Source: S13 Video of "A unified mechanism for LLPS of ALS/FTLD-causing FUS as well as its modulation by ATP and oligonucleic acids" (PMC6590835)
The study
The authors purify tag-free recombinant FUS and pieces of it, mix them with ATP, related small molecules, a short RNA or single-stranded DNAs, and use NMR and differential interference contrast (DIC) microscopy to study liquid-liquid phase separation, the demixing of a protein solution into protein-rich liquid droplets and a dilute phase.

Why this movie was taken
It is one of a set of conditions imaged by DIC. No cells are present. The sample is the FUS C-terminal domain (residues 371-526, rich in arginine and lysine), with its zinc finger unfolded by removing zinc, mixed 1:1 (molar) with T24, a single-stranded DNA of 24 thymidines. Stated conditions: 20 µM protein, 5 mM sodium phosphate, pH 6.0, 1 mM MgCl2, 25 °C. There is no fluorescent label; contrast comes from refractive-index differences. Single grey panel with black side bars; no clock or scale bar is visible, and frame interval and pixel size are not given.

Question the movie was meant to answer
What, if anything, can be seen in this protein-DNA mixture, and how does it look and behave over time?

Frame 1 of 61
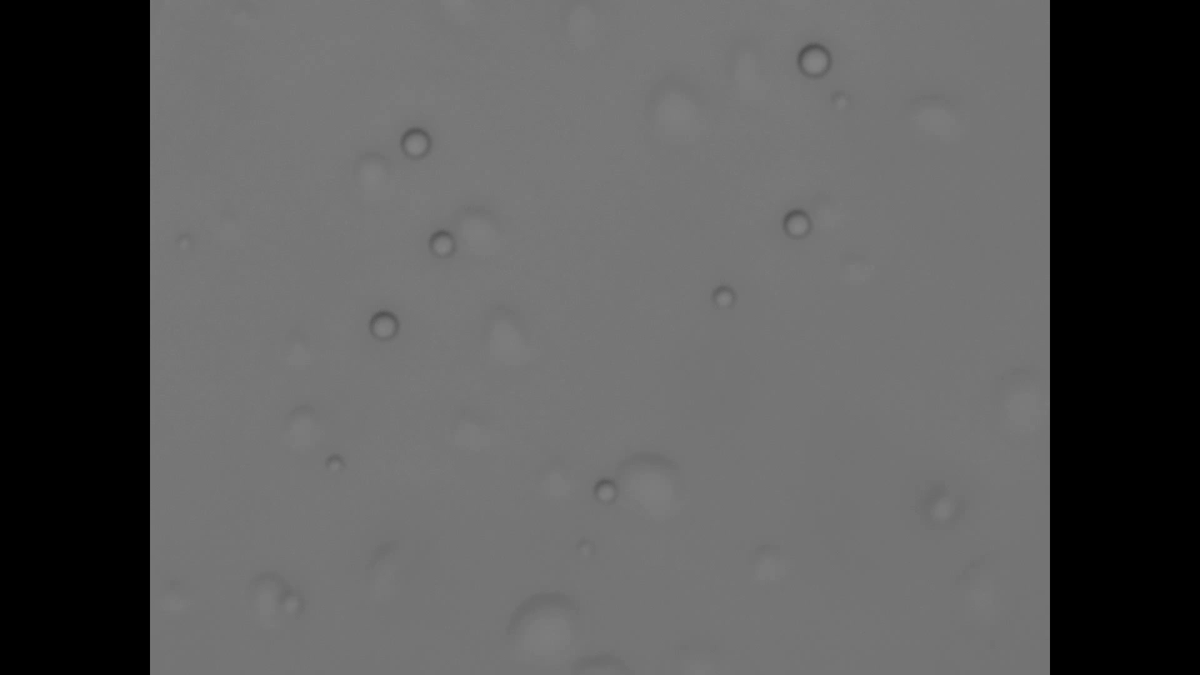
The FUS C-terminal domain and T24 have already demixed into a protein-rich phase and a dilute phase. Smooth, round, sharp-rimmed bodies of several sizes stand out by refractive index, as expected of condensed droplets rounded by interfacial tension. Paler, low-relief bodies, several of them oblong or irregular, lie among them. They could be condensate spread on the chamber surface or droplets out of focus, and one frame cannot tell these apart.

The domain carries two RGG-rich stretches flanking a zinc finger. Without zinc, that finger loses its fold, leaving a largely disordered, positively charged chain. T24 is a flexible polyanion with 24 bases. In related systems, arginine and lysine pair with phosphates while arginine also stacks on bases; because both partners are multivalent, each DNA can bridge several proteins into a network. That is probably what holds these droplets together, although an unlabelled image cannot show the composition of either phase.

The experiment tests whether this pair condenses without a folded finger, and the droplets suggest that the fold is not essential. Roundness alone does not prove fluidity. The later frames can test that through fusion and relaxation, and can show whether droplets grow, settle, dissolve or remain stable.

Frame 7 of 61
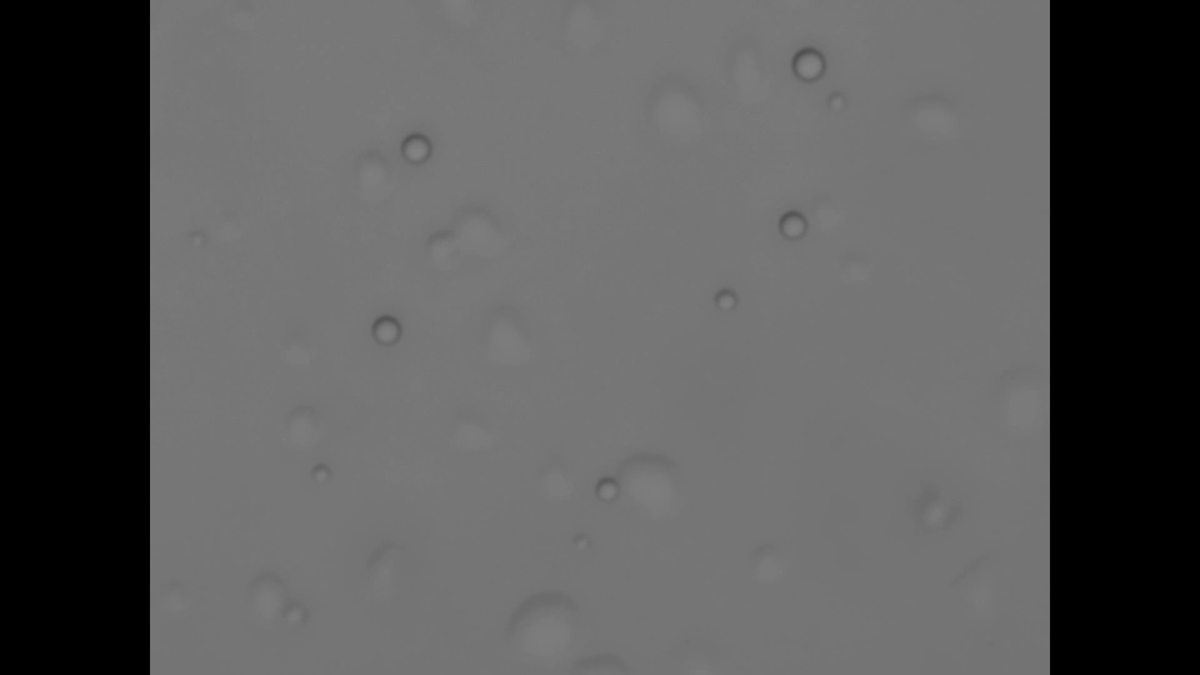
One droplet appears to have landed on the glass and wetted it, the first direct sign that this phase flows. It drifted as a sharp sphere, lost contrast slightly, then within one frame step became a broader, pale, low-relief patch in almost the same place, abutting its larger pale neighbour. The two outlines remain distinct, so fusion is not established. Leaving focus could also blur a droplet, but the abrupt spreading favours wetting. Protein condensates commonly wet microscope slides because their surface tension is ultralow (PMC10586374); attraction between these positively charged chains and the glass may add to that.

Many of the pale bodies are therefore probably flattened, surface-bound condensate, since they stay fixed, some with irregular outlines, while the sharp spheres shift. The spheres move by different amounts and directions, with some small ones travelling furthest, consistent with Brownian motion. Their first step is about four times their usual one while the patches stay still, so more time probably passed between the first two frames. Sphere sizes barely change, so neither growth nor dissolution is apparent.

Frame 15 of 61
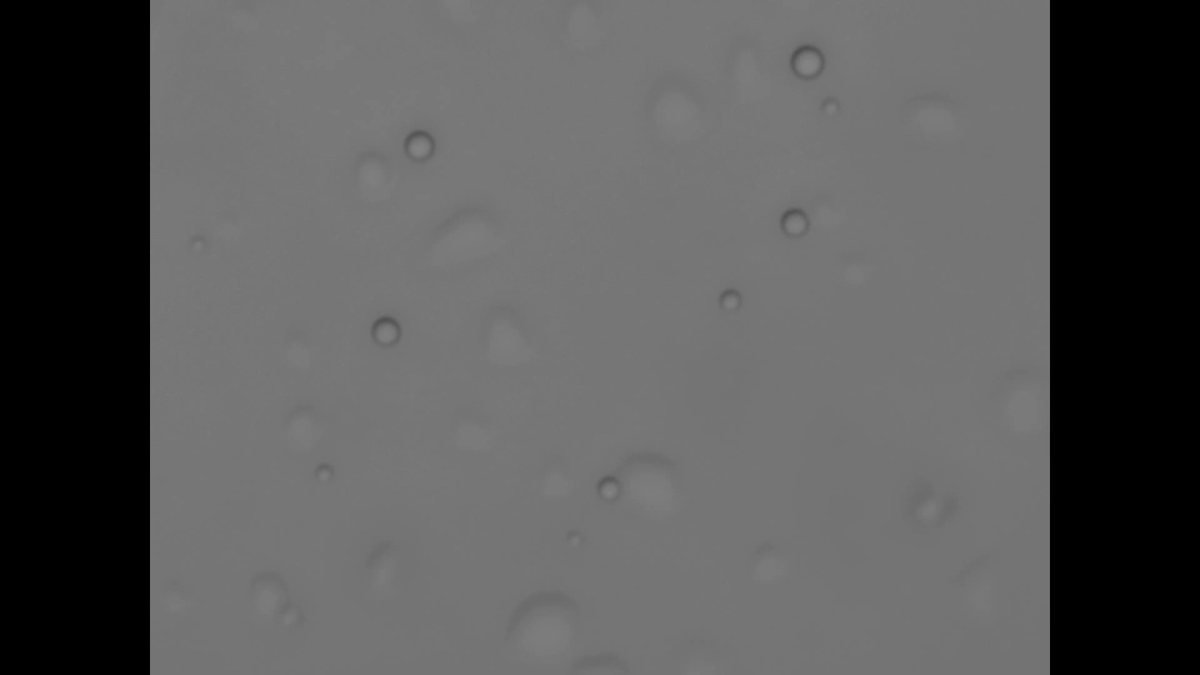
The newly spread droplet and its larger neighbour have now coalesced, the first fusion seen and stronger evidence than wetting alone that this condensate is liquid. The notch between them is already shallower one frame later and nearly gone by frames 10-11, leaving one continuous outline over roughly their combined footprint. Interfacial tension probably drove this, since merging removes interface with the dilute phase; it requires the protein-DNA contacts to break and re-form quickly enough for the material to flow, even with the zinc finger unfolded.

The fused body then rounds only slightly: it shortens by somewhat less than a tenth after frame 8 and is still about twice as long as wide at frame 15. Its edge is probably held back where it adheres to the glass, which would also explain the other irregular patches, although slow relaxation of a viscous phase is an alternative.

The spheres keep jittering without clear size change. One beside a large patch remains separate, perhaps because it sits at a different height or has not made contact.

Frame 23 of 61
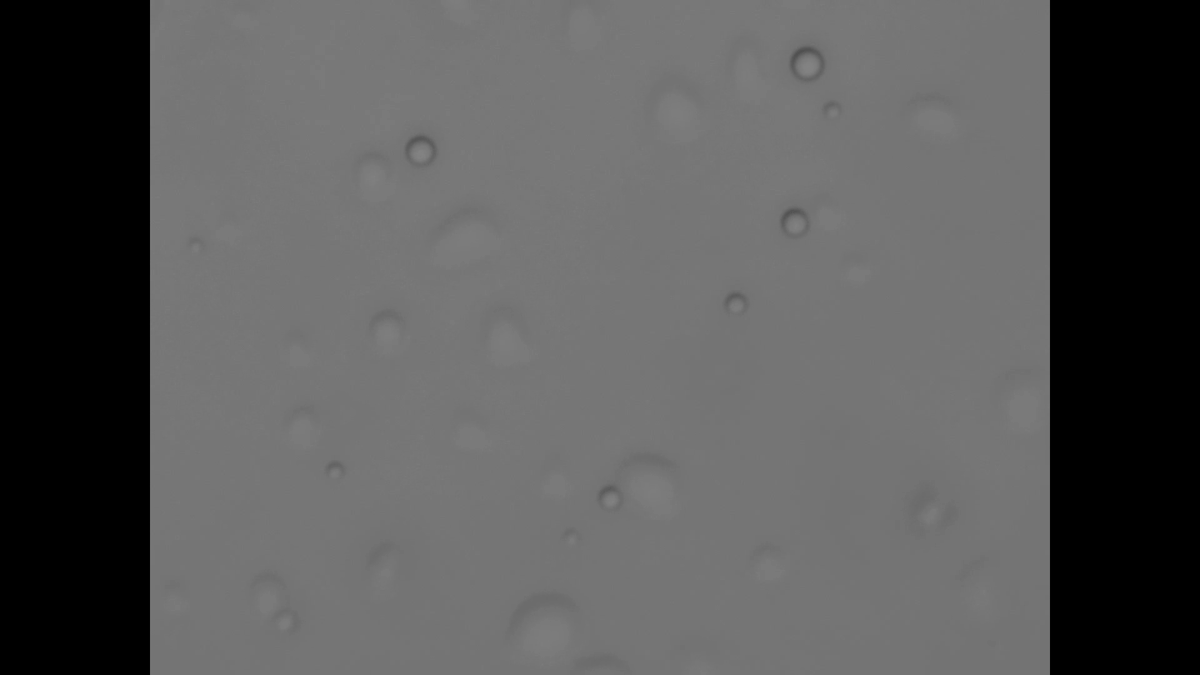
A second droplet has wetted the glass, so wetting is a recurring behaviour of this condensate. It stayed a sharp sphere and barely moved through frame 19, lost much of its rim contrast at frame 20, and by frames 22-23 had become a broader, paler patch in the same place. Neighbouring spheres stay sharp, which rules out a general focus shift.

The sequence fits a droplet resting close to the glass until the thin film of dilute phase beneath it drained or ruptured, after which adhesion pulled the condensate outward. That film is inferred, not seen. Spreading is modest so far, perhaps because interfacial tension and viscosity oppose adhesion, or because it is unfinished. No neighbour was touching this droplet, so it spread without fusing.

The fused patch keeps rounding slowly, a little shorter and wider than at frame 15, so its material still flows and its edge is not fully pinned. Most older patches keep their irregular outlines. The small sphere beside the large patch shifts along its edge yet remains separate, so proximity alone has not produced fusion there. The other spheres keep jittering at similar sizes.

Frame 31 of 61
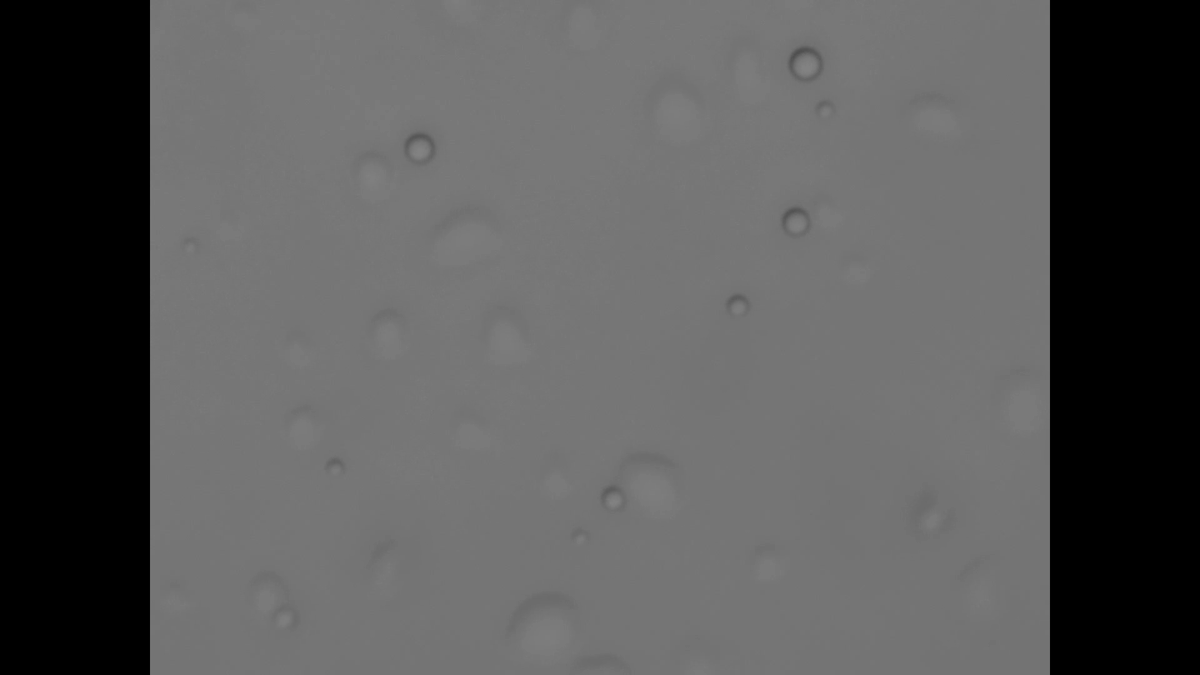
The second wetted droplet keeps flattening, so its spreading was unfinished at frame 23. Its remaining dark rim fades and its body becomes slightly longer and paler, mostly by about frame 27, with little further change through frame 31. This slowing fits adhesion to the glass pulling the condensate outward until viscosity and interfacial tension, or pinning of its edge, hold it back. The gradual finish also argues against a droplet simply drifting out of focus, since it stays in place while nearby spheres remain sharp.

The fused patch also rounds a little more, its length falling to just under twice its width, while most other older patches hold their outlines. This fits slow flow of a viscous material that still feels drag from the glass.

No new wetting or fusion occurs. The sphere beside the large patch shifts slightly toward it yet keeps its own rim, so a thin layer of dilute phase or a difference in height probably still separates them. Several of the smallest spheres wander further than the largest, as expected for Brownian motion. With no clear size change among the spheres, ripening or dissolution is not detectable.

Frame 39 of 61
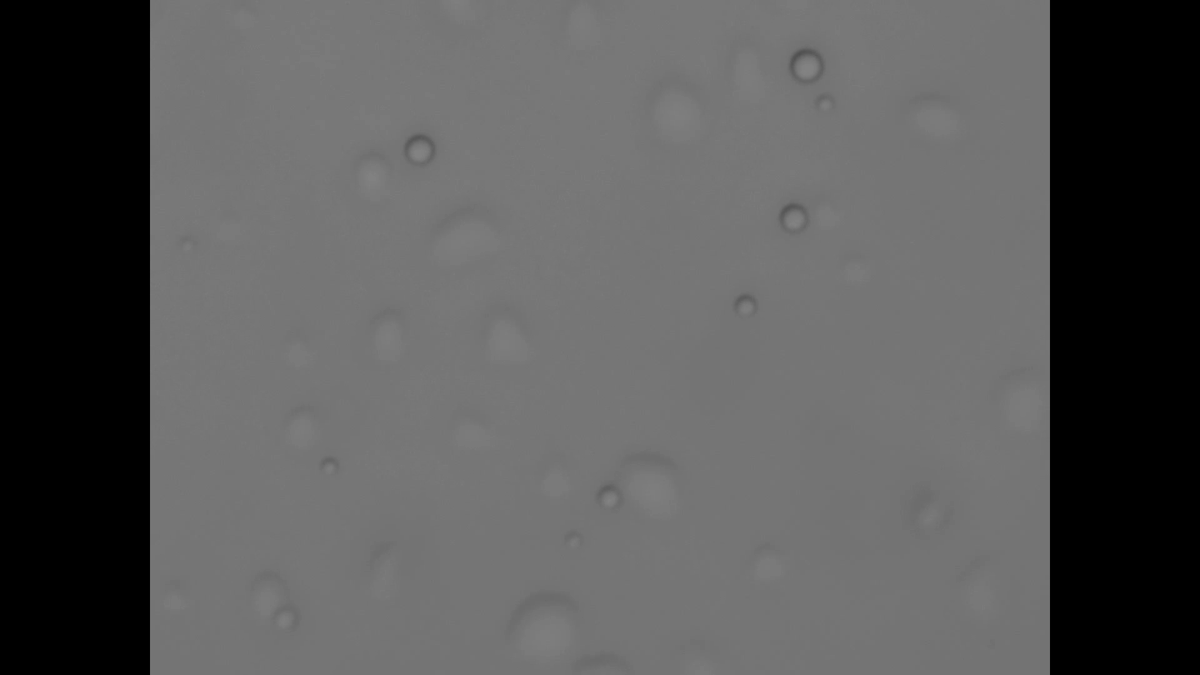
The system is quiet over this interval: no droplet wets the glass and none fuse, so the condensate appears metastable, with each change waiting on a chance contact. The small sphere beside the large patch has moved slightly away again, so its earlier approach was probably Brownian wandering rather than attraction or the start of fusion.

The other free spheres move in different directions, one mid-sized sphere sideways and its neighbours otherwise, which argues against bulk flow. The largest barely shifts. The faint sphere at the far edge loses some rim contrast; it has probably moved slightly out of focus, though slow dissolution cannot be excluded for a droplet this small. Larger spheres keep their size, so there is no sign of ripening.

The wetted patches hold their places and approximate outlines, and the fused one has nearly stopped rounding, as expected if adhesion to the glass now holds its edge. A small body touching one lower patch hardly moves here and does not merge. It had slid around the patch edge in earlier frames, so it is probably a free droplet and not stuck to the glass.

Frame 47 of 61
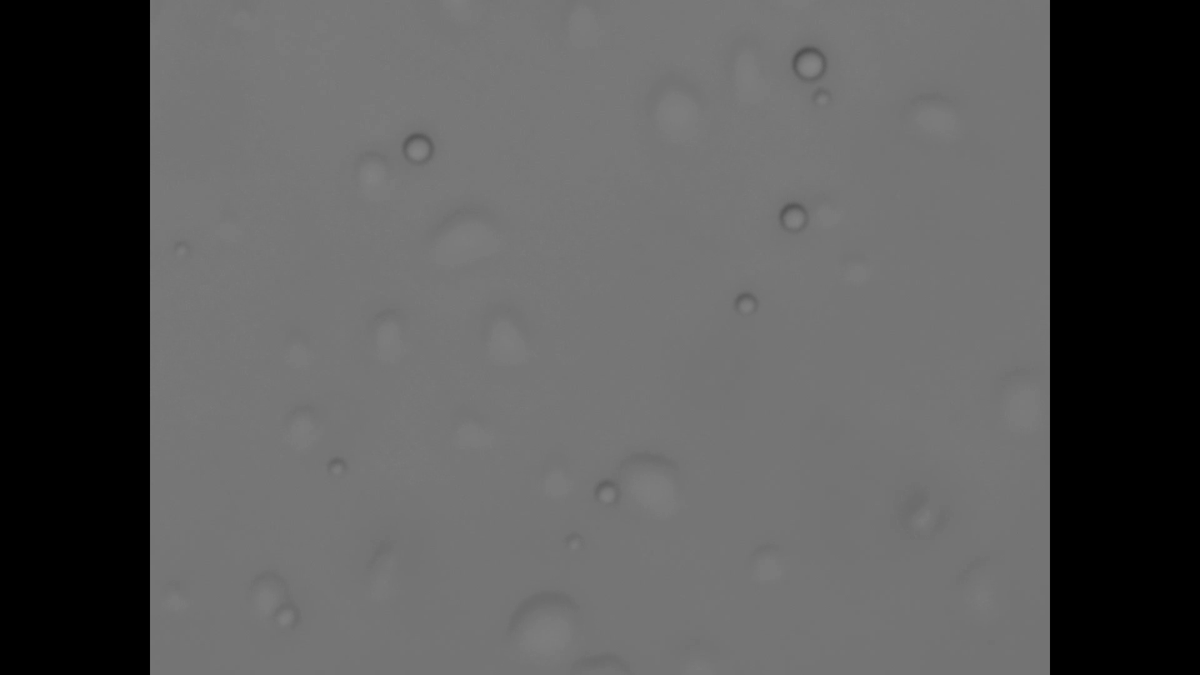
The condensate stays in the same quiet, metastable state: no droplet newly wets the glass or fuses, and the wetted patches hold their outlines. The free spheres still jitter independently. The smaller ones cover more distance, two of them moving in roughly opposite directions, while the larger ones barely shift, so Brownian motion remains a better explanation than flow.

The faint sphere at the far edge has regained its rim contrast at about the same size, which weakens the dissolution alternative I raised at frame 39 and favours a small change in focus. The small sphere below the largest one has moved slightly closer, but a gap remains, and such approaches have reversed before. The sphere beside the large patch again shifts along its edge without merging.

Fusion and wetting are therefore probably limited by how rarely droplets make true contact, since in the earlier coalescence the notch filled within a few frames once two bodies touched. Sphere sizes are steady, so ripening is too slow to detect here.

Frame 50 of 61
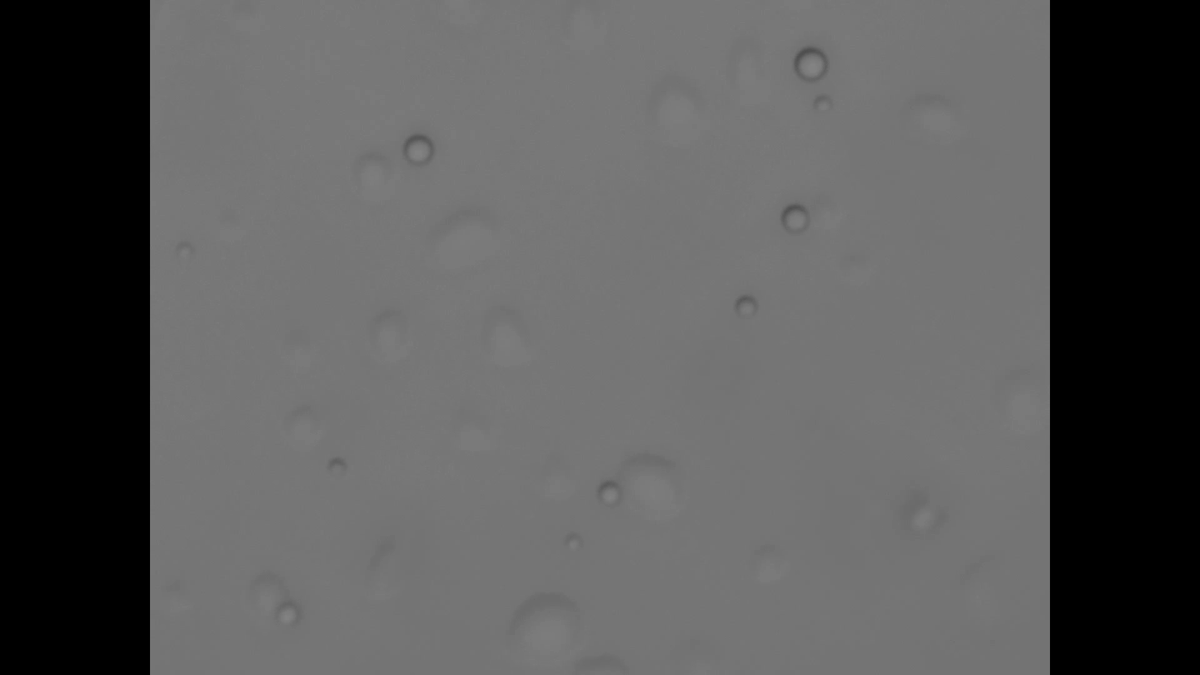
The condensate remains metastable: no droplet fuses or newly wets the glass over these three frames. The small sphere below the largest one has drifted away again, so its earlier approach was another Brownian excursion and not a step toward fusion. The other spheres, small and large, make only short moves of similar size, and all keep their sizes.

The interiors of the wetted patches fade together between frames 48 and 49 without changing outline or position; such a simultaneous change points to a small focus shift, not to thinning or dissolution of the condensate. With that shift, the small body touching a lower patch shows a clearer rim, like a rounded droplet, and it has moved slightly. It and the sphere beside the large patch still have not merged with their neighbours, probably because dilute phase or a difference in height separates them.

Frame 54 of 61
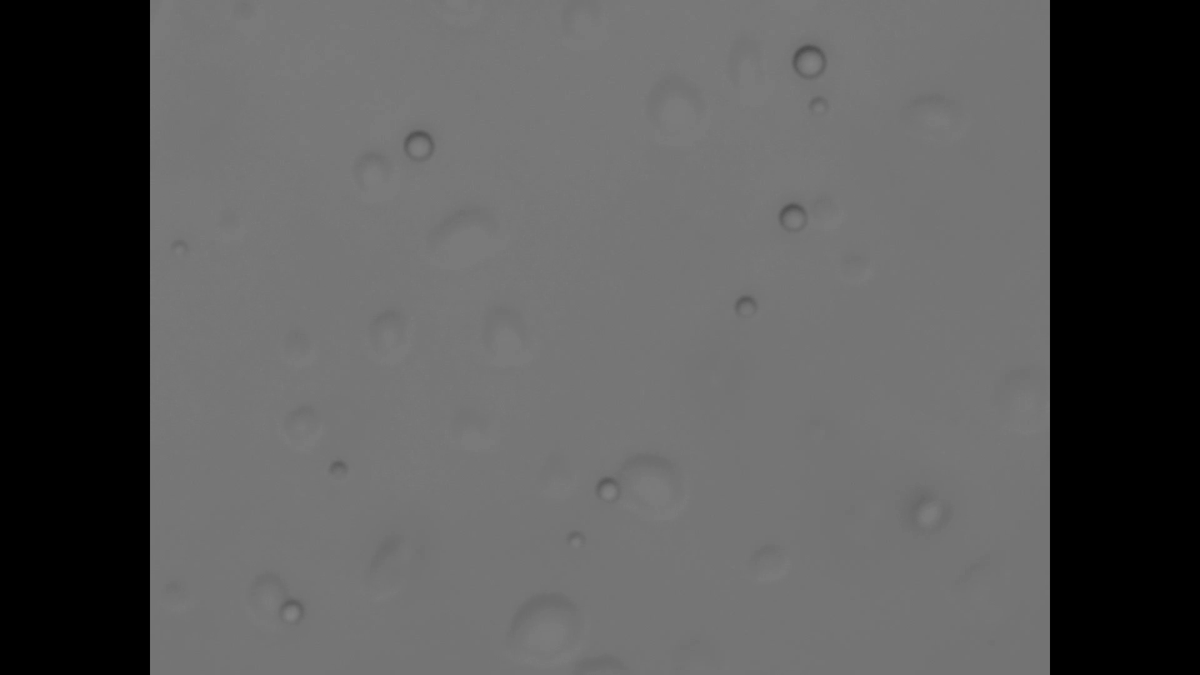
The condensate stays metastable, with no new wetting or fusion. The small body touching a lower patch has a complete round rim and shifts slightly along and away from it, so it is most likely a free droplet beside or above the patch. The sphere beside the large patch also moves a little along its edge and remains unmerged.

The small sphere below the largest one is slightly farther away, and the faint sphere at the far edge again moves more than most of the larger ones, in keeping with Brownian motion. A blurred, rounded body near the opposite edge also shifts while the wetted patches hold position, so it is probably a suspended droplet outside the focal plane.

Several patches show clearer pale lower borders without spreading, which suggests further focus drift. Sphere sizes remain steady, giving no sign of ripening or dissolution.

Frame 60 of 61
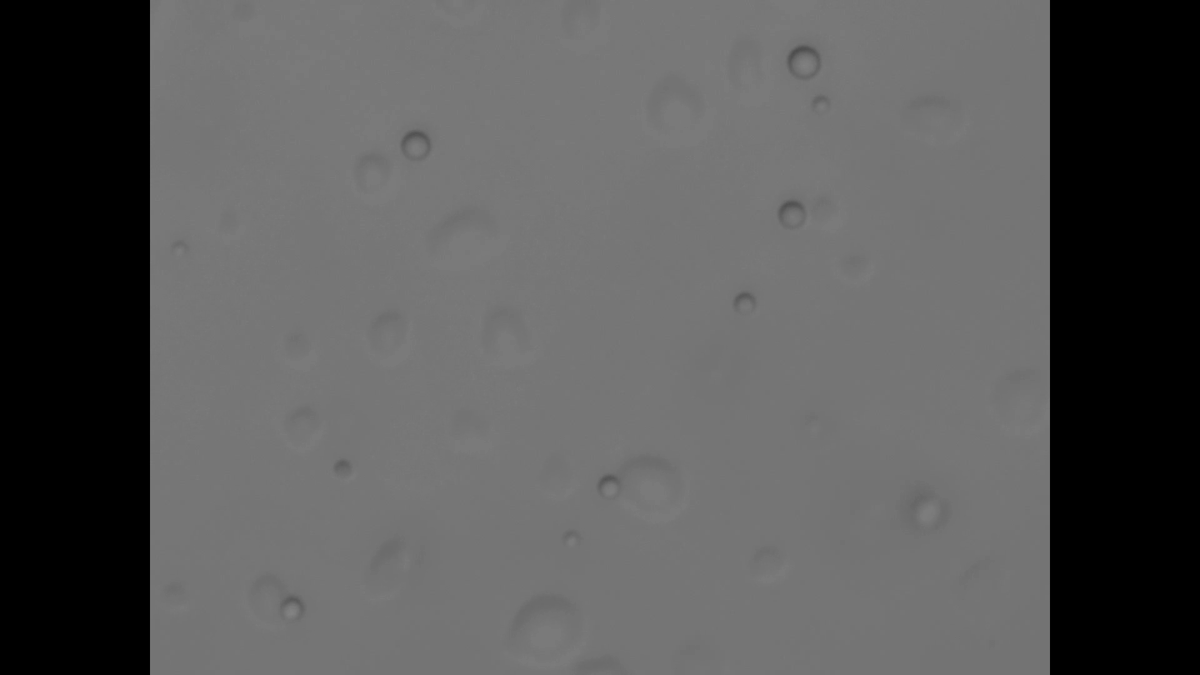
The condensate ends this interval dispersed as before, with no new wetting or fusion. The largest sphere drifts sideways by as much as or more than most of the small ones, while the small sphere below it moves slightly the opposite way. That shows the largest is still free, not stuck to the glass. Over the movie so far the ordering is nevertheless clear: from one frame to the next the smallest spheres have a mean squared displacement about four times that of the largest, as expected for Brownian motion.

The two spheres beside wetted patches slide slightly along the patch edges and still do not merge, so a residual film of dilute phase or a height difference probably keeps them apart. Sphere sizes and patch outlines hold.

Taken together, FUS C-terminal domain with an unfolded finger and T24 form a phase that flowed in two wettings and one fusion, with slow rounding of the fused patch to about frame 31, but coarsened little. The later frames do not test whether droplet interiors are still fluid. Without a DNA-free control in view, this movie alone cannot show that T24 is required.

